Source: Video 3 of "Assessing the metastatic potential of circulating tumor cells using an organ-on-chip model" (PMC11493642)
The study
The authors let human endothelial cells and lung fibroblasts self-assemble into a perfusable vessel network in fibrin gel, inside a microfluidic chip whose central chamber is bordered by trapezoidal micropillars. They add subpopulations of the human lung cancer line A549 (epithelial-like holoclones or mesenchymal-like paraclones) and test how these behave in the network.

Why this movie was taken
It is the live imaging of holoclones, the counterpart of a paraclone movie. GFP-labelled holoclones were introduced on day 6 of network culture in endothelial growth medium. Single panel, grey transmitted-light-type view; no GFP signal is evident in the two frames seen. The coloured lines are not stains: they appear to be the authors' manual tracks of selected cells, one colour per track. The endothelial cell type here is not stated (HUVECs in most experiments). Spinning-disk microscope; printed clock 00:00 to 12:00 (hh:mm), 13 frames, so about 1 h apart. Scale bar 100 µm.

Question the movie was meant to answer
Do holoclones move over 12 h in the vessel network, how far, and where are they relative to the vessels?

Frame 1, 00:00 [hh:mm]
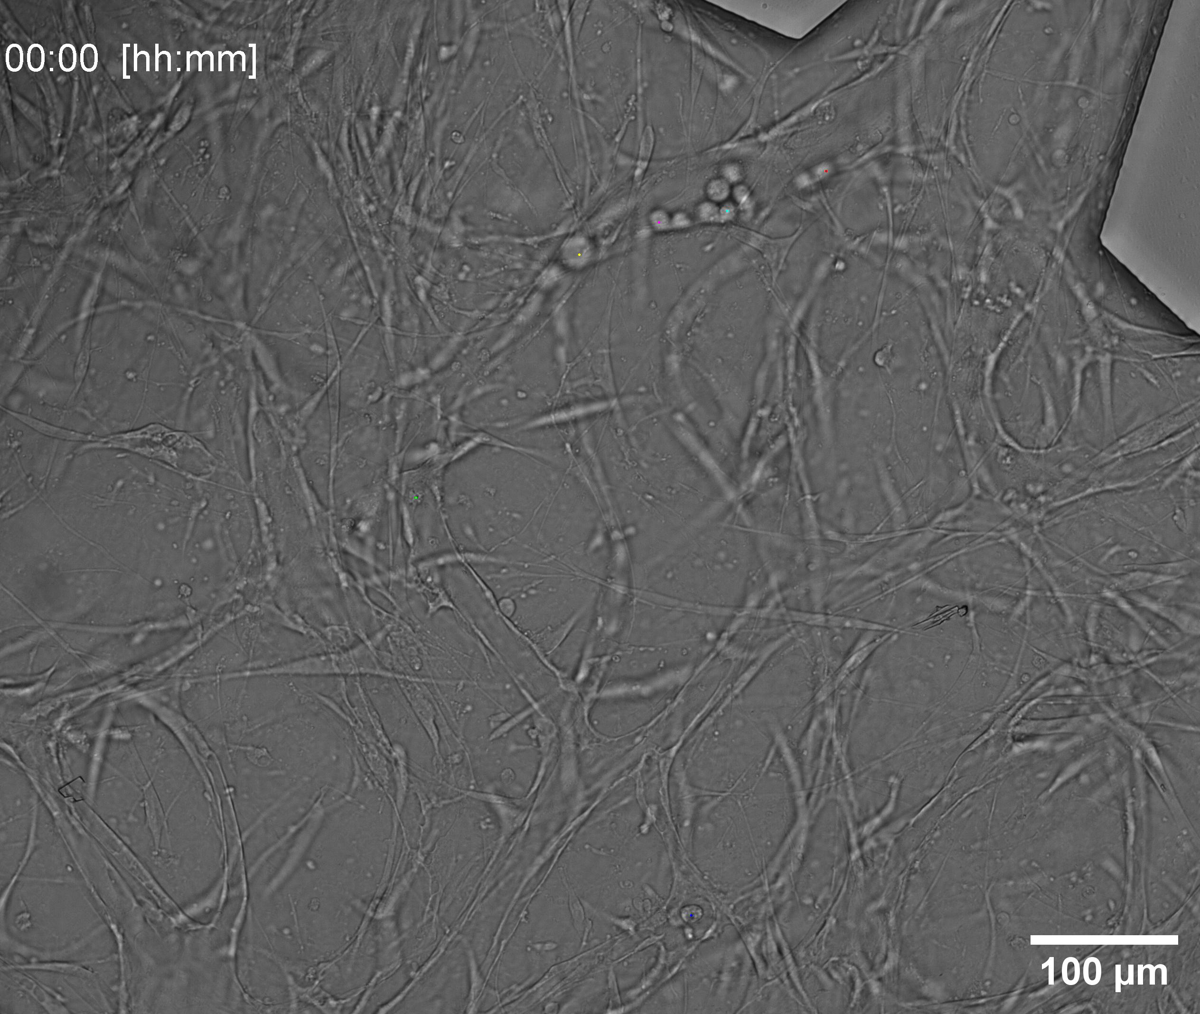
Endothelial cells and lung fibroblasts have built a branching network in fibrin gel, and the tumour cells now sit in it as compact, rounded guests. In such co-cultures, endothelial cells join into hollow tubes while fibroblasts supply growth factors and matrix that stabilise them. Here, long paired borders suggest vessel walls enclosing lumens, and thin spindle cells, probably mostly fibroblasts, cross the gel between them. Without labels, the two types cannot be firmly separated.

The holoclones are epithelial-like A549 cells, a state generally linked to strong cell-cell adhesion and limited single-cell migration. The experiment asks whether they stay lodged, crawl along the endothelium or cross it over 12 h.

At the start, most of the conspicuous round cells, roughly 12–20 µm across, lie along one broad vessel near the micropillars. They form a small cluster, a short row against one wall and a separate pair, with a larger cell, or tight clump, further along. This arrangement suggests cells confined in a lumen, though a single plane cannot prove it. They show no obvious protrusions, so they have probably not spread on the endothelium. Two other tracked cells lie apart among the strands, where their relation to a lumen is unclear.

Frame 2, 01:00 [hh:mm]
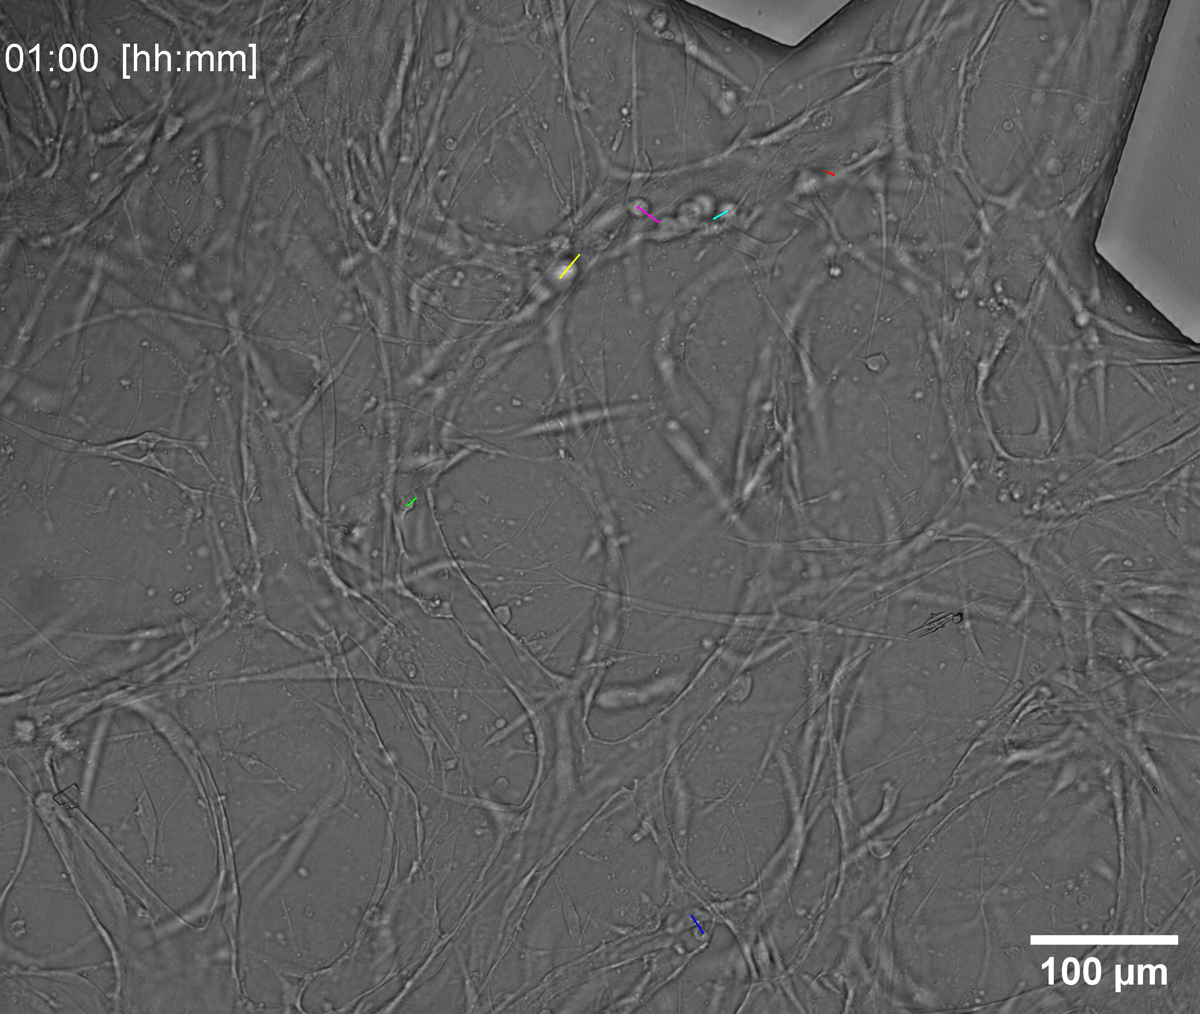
The holoclone cells in the broad vessel begin to rearrange within an hour, some flattening while others stay round. The row's other members lose their distinct outlines and the wall there looks smoother and thicker, probably because those cells are adhering and spreading on the endothelium. The row's end cell stays sharply round yet moves off that wall, and several cluster cells are still round. The larger cell looks smaller and blurred, which may be no more than a shift out of focus.

The micropillars also shifted about 6 µm, so part of every track is drift of the whole field. After allowing for that, the row's end cell moved roughly 20 µm, the larger cell 15 µm and the tracked cell of the pair 10 µm, while the cluster cell moved nearer 5 µm. They went in different directions along or across the vessel, which argues against one steady flow carrying them and fits local crawling or loosening of contacts. One tracked cell among the strands moved little beyond drift, the other roughly 13 µm. The network keeps its layout, and no crossing of a vessel wall is evident.

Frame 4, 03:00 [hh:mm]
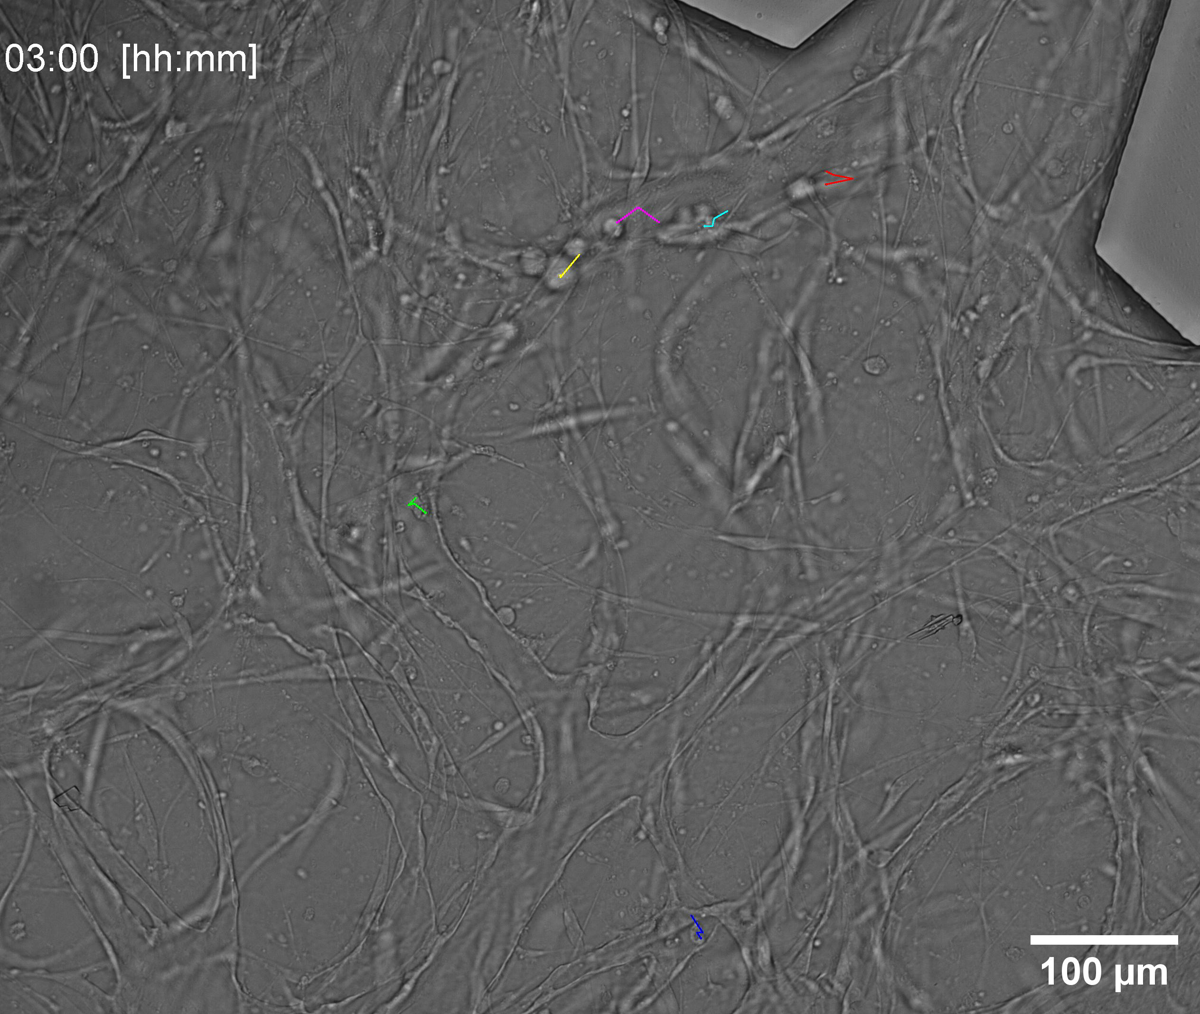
The holoclone cells are behaving individually within the broad vessel, some flattening onto its wall while others move in short bouts and stay round. The row's end cell paused for an hour, then advanced about 17 µm along the vessel toward the large cell, which hardly moved. The cluster cell crept only about 5 µm per hour, and long flat bodies now line the wall beneath the last round cells of the cluster, as expected if its members are spreading. The pair's track went out about 14 µm and came back about 20 µm. The body under it is a faint, elongated shape along the wall, whereas its untracked partner remains round. With the micropillars nearly steady, these displacements are not drift. Reversals and pauses in neighbours fit local probing of the endothelium or nudging rather than steady perfusion.

Around the large cell other round cells have become visible. The two outlying tracked cells stay local, one stepping about 12 µm in the last hour. Beside that cell the vessel itself is remodelling: a spiky cell on one border flattens out, so that side becomes a smoother wall, probably endothelium. No cell clearly leaves the broad vessel for the gel.

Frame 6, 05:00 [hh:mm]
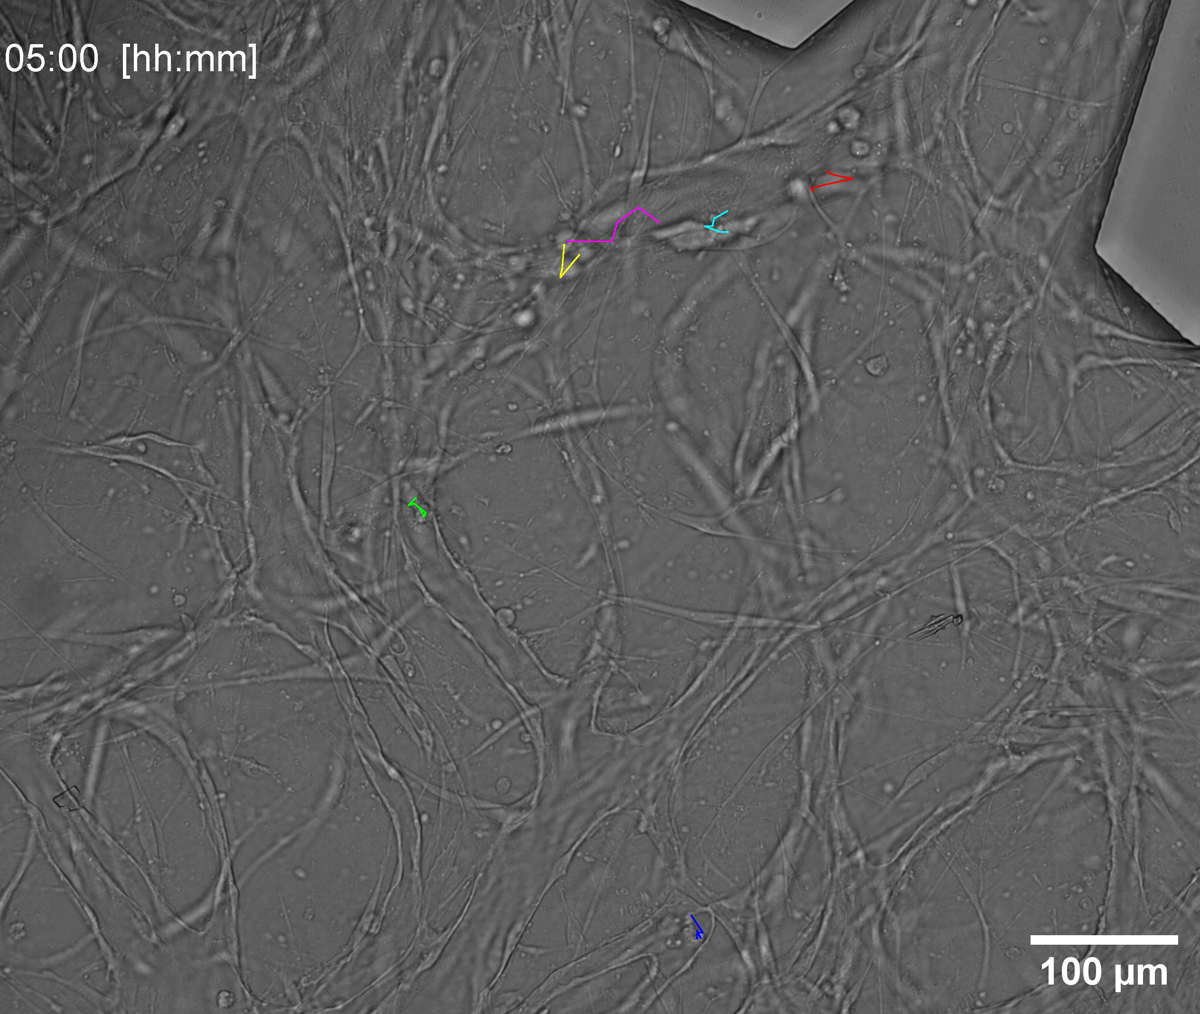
The holoclone cluster has flattened: where round cells sat at 03:00, elongated bodies now lie along the vessel wall. Nearby strands keep their sharpness, so focus is an unlikely explanation and spreading on the endothelium is probable. The cluster track reversed by about 17 µm over this patch.

The row's end cell edged about 13 µm in the first hour, then its track covered about 30 µm, its longest step so far. The large cell, nearly still earlier, turned back toward it by about 22 µm in all, so their tracks now meet. They may have touched and begun to re-form cell-cell contacts, as expected of an epithelial-like state, but they could also overlap at different depths. With hourly sampling and no sharp round cell under either track end, a swapped identity is also possible. The pair's track moved about 12 µm, stopping beside the round partner.

Granular round bodies appear toward the far wall near the pair, first one at 04:00, then three by 05:00. They may be loose or dying cells moving within the lumen, but their identity is unknown. The two outlying cells barely move, and no tracked cell clearly crosses into the gel.

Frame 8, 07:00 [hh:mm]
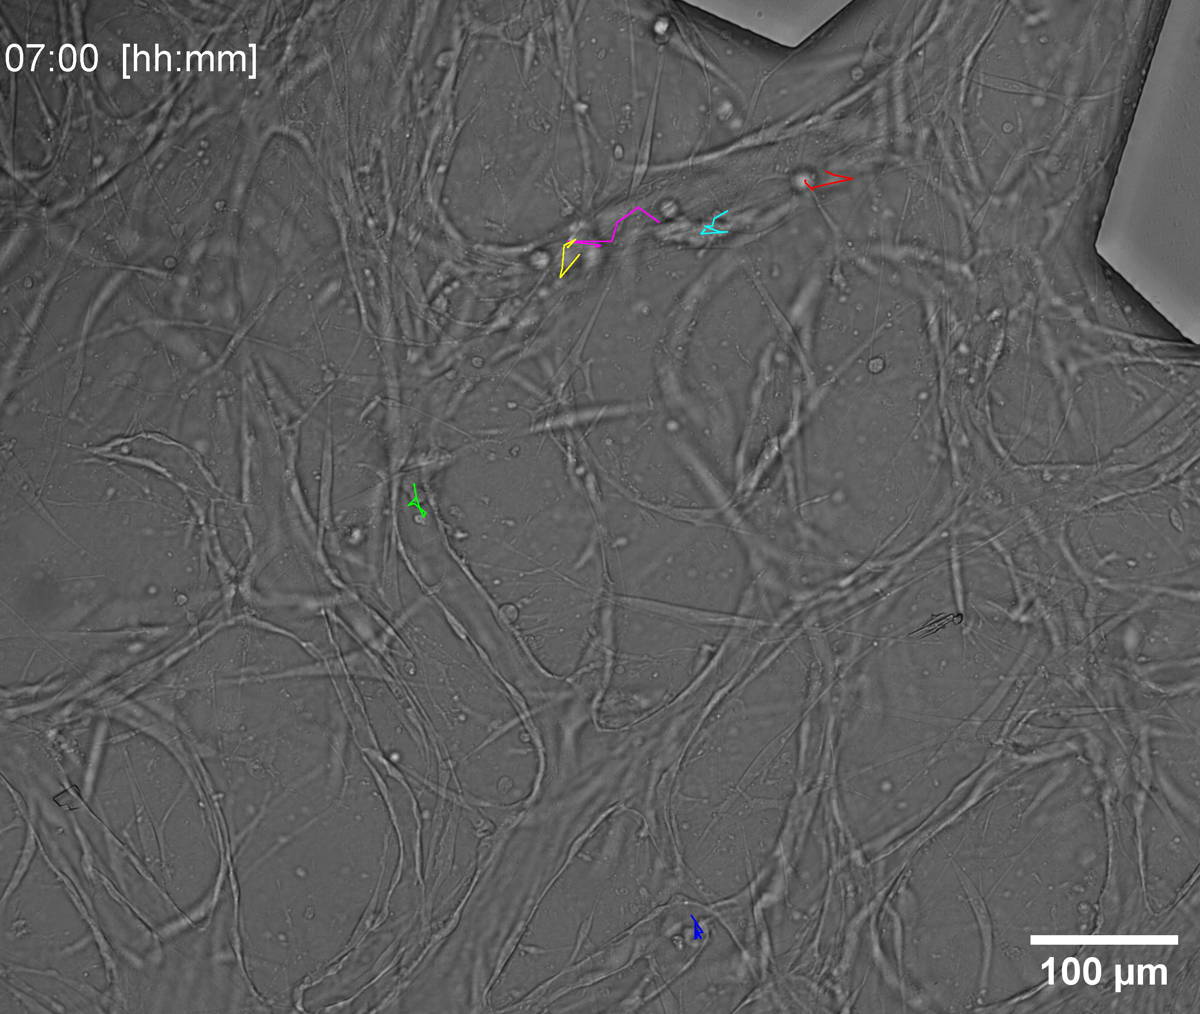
A cell rounds up out of the flattened cluster, so spreading on the endothelium is reversible or incomplete. At 06:00 a soft-edged body about 16 µm across bulges beside the elongated cells. By 07:00 it is a compact sphere of roughly 12 µm with a bright bar across it. It may be detaching, or perhaps entering division, though one transmitted-light frame cannot identify a chromosome plate.

The row's end cell stops advancing and doubles back roughly 20 µm by 06:00, while the large cell steps about 10 µm the same way and then partly retreats. Their paths overlap too much to show a lasting contact. The cluster cell also reverses, about 20 µm back along the vessel and then about 10 µm the other way. The pair's track now sits on the round cell that was its partner, so the two cells overlap or the track has changed cell. Of the bodies near the far wall, two remain at 06:00 and none at 07:00, so they probably drifted off or left focus.

One outlying track extends about 10 µm along a channel bounded by paired walls, so that cell may lie in a lumen. The other stays put against the inside of a border now resolving into the blunt end of a second channel. No tracked cell clearly crosses a wall.

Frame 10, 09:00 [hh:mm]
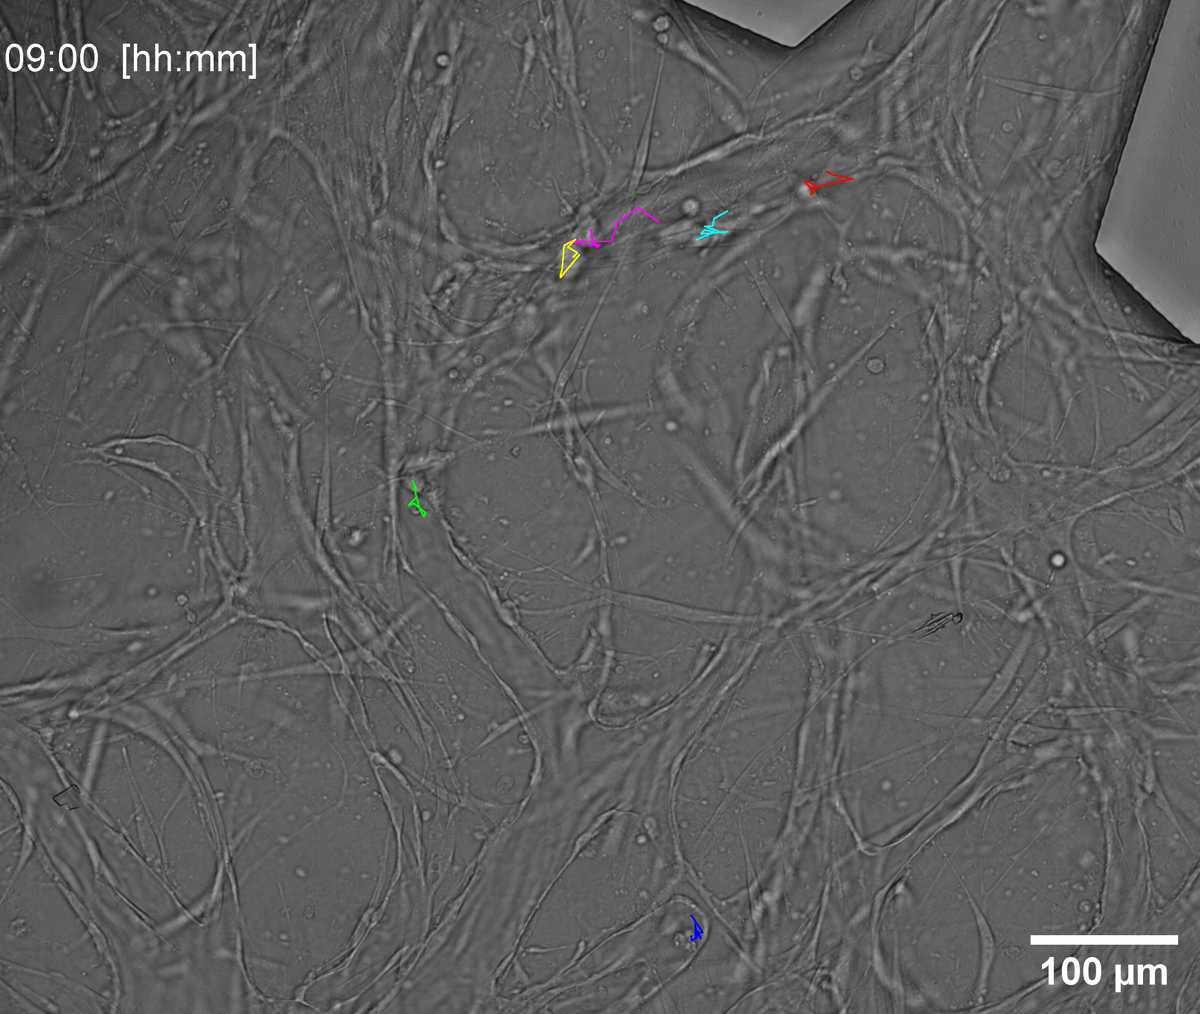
The vessel around one outlying holoclone cell is widening while the cells themselves gain little ground. The upper part of the paired-wall channel opens from about 30 to 36 µm as the endothelium, probably, moves outward at nearly 3 µm per hour. So vessel walls move on the same scale as slow cell steps, and some tracked motion could be passive. The cell there probably retreats toward its start.

In the broad vessel, the row's end cell lingers, then steps about 12 µm toward the far wall by 09:00, and the large cell shifts back and forth nearby. The cluster cell works slightly further along the vessel. The pair's track shuttles roughly 10 µm out and back around a round cell that barely moves. This fits adhesion strong enough to hold cells but not to support sustained crawling.

The untracked cell that rounded up beside the cluster now shrinks to about 10 µm and advances roughly 7 µm per hour toward the pair. It has not divided. Another round cell beside the large cell loses its distinct outline; it may have flattened, moved or left focus. The other outlier barely moves. A bright round body appears among distant strands at 09:00, possibly carried in or newly in focus. No wall crossing is evident.

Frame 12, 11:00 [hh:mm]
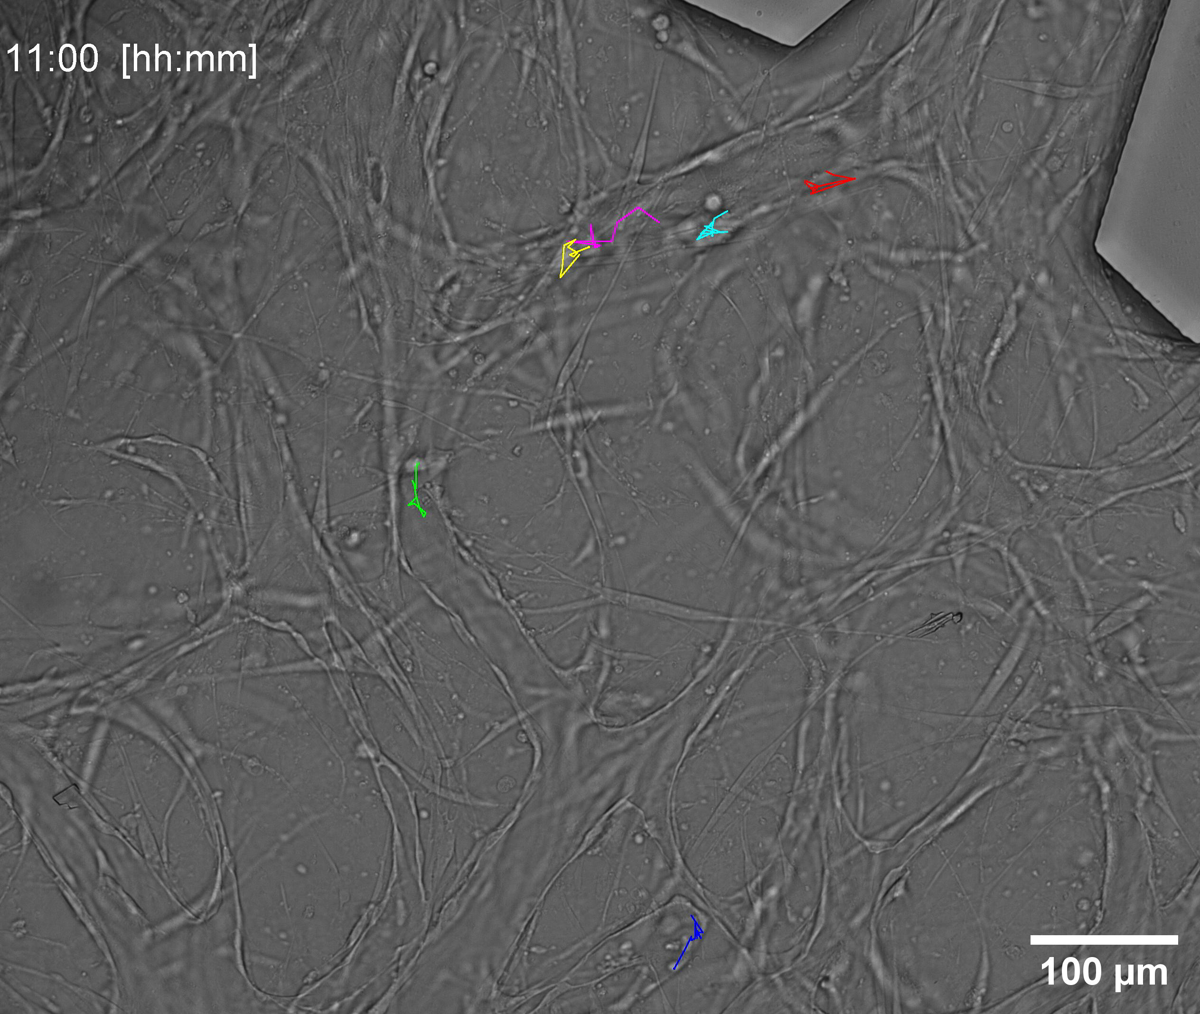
The two outlying holoclone cells, quiet for most of the movie, now make the most consistent advances, so local retention does not mean immobility. The one that had barely moved runs about 25 µm in one direction over two hours. It follows the inner side of the curved wall that forms the blunt end of a paired-wall channel, with other granular bodies nearby. That persistence fits crawling along endothelium inside a lumen, though one plane cannot prove it is inside and being pulled by neighbours is possible. The cell in the first paired-wall channel steps about 10 µm along it by 10:00, then nearly stops, while that channel keeps widening to about 40 µm.

In the broad vessel, back-and-forth movement continues. The large cell edges about 13 µm toward the row's end cell, while the cluster cell shuttles locally. The pair's track leaps back by roughly 30 µm at 10:00 just as the round cell beneath it disappears from view. The cell may have flattened and moved, or the track may have returned to the elongated cell it began on. The untracked round cell moves about 12 µm by 10:00, then slows.

The bright body among distant strands shifts about 12 µm and is gone by 11:00, so it probably never adhered firmly or left focus. No wall crossing is evident.

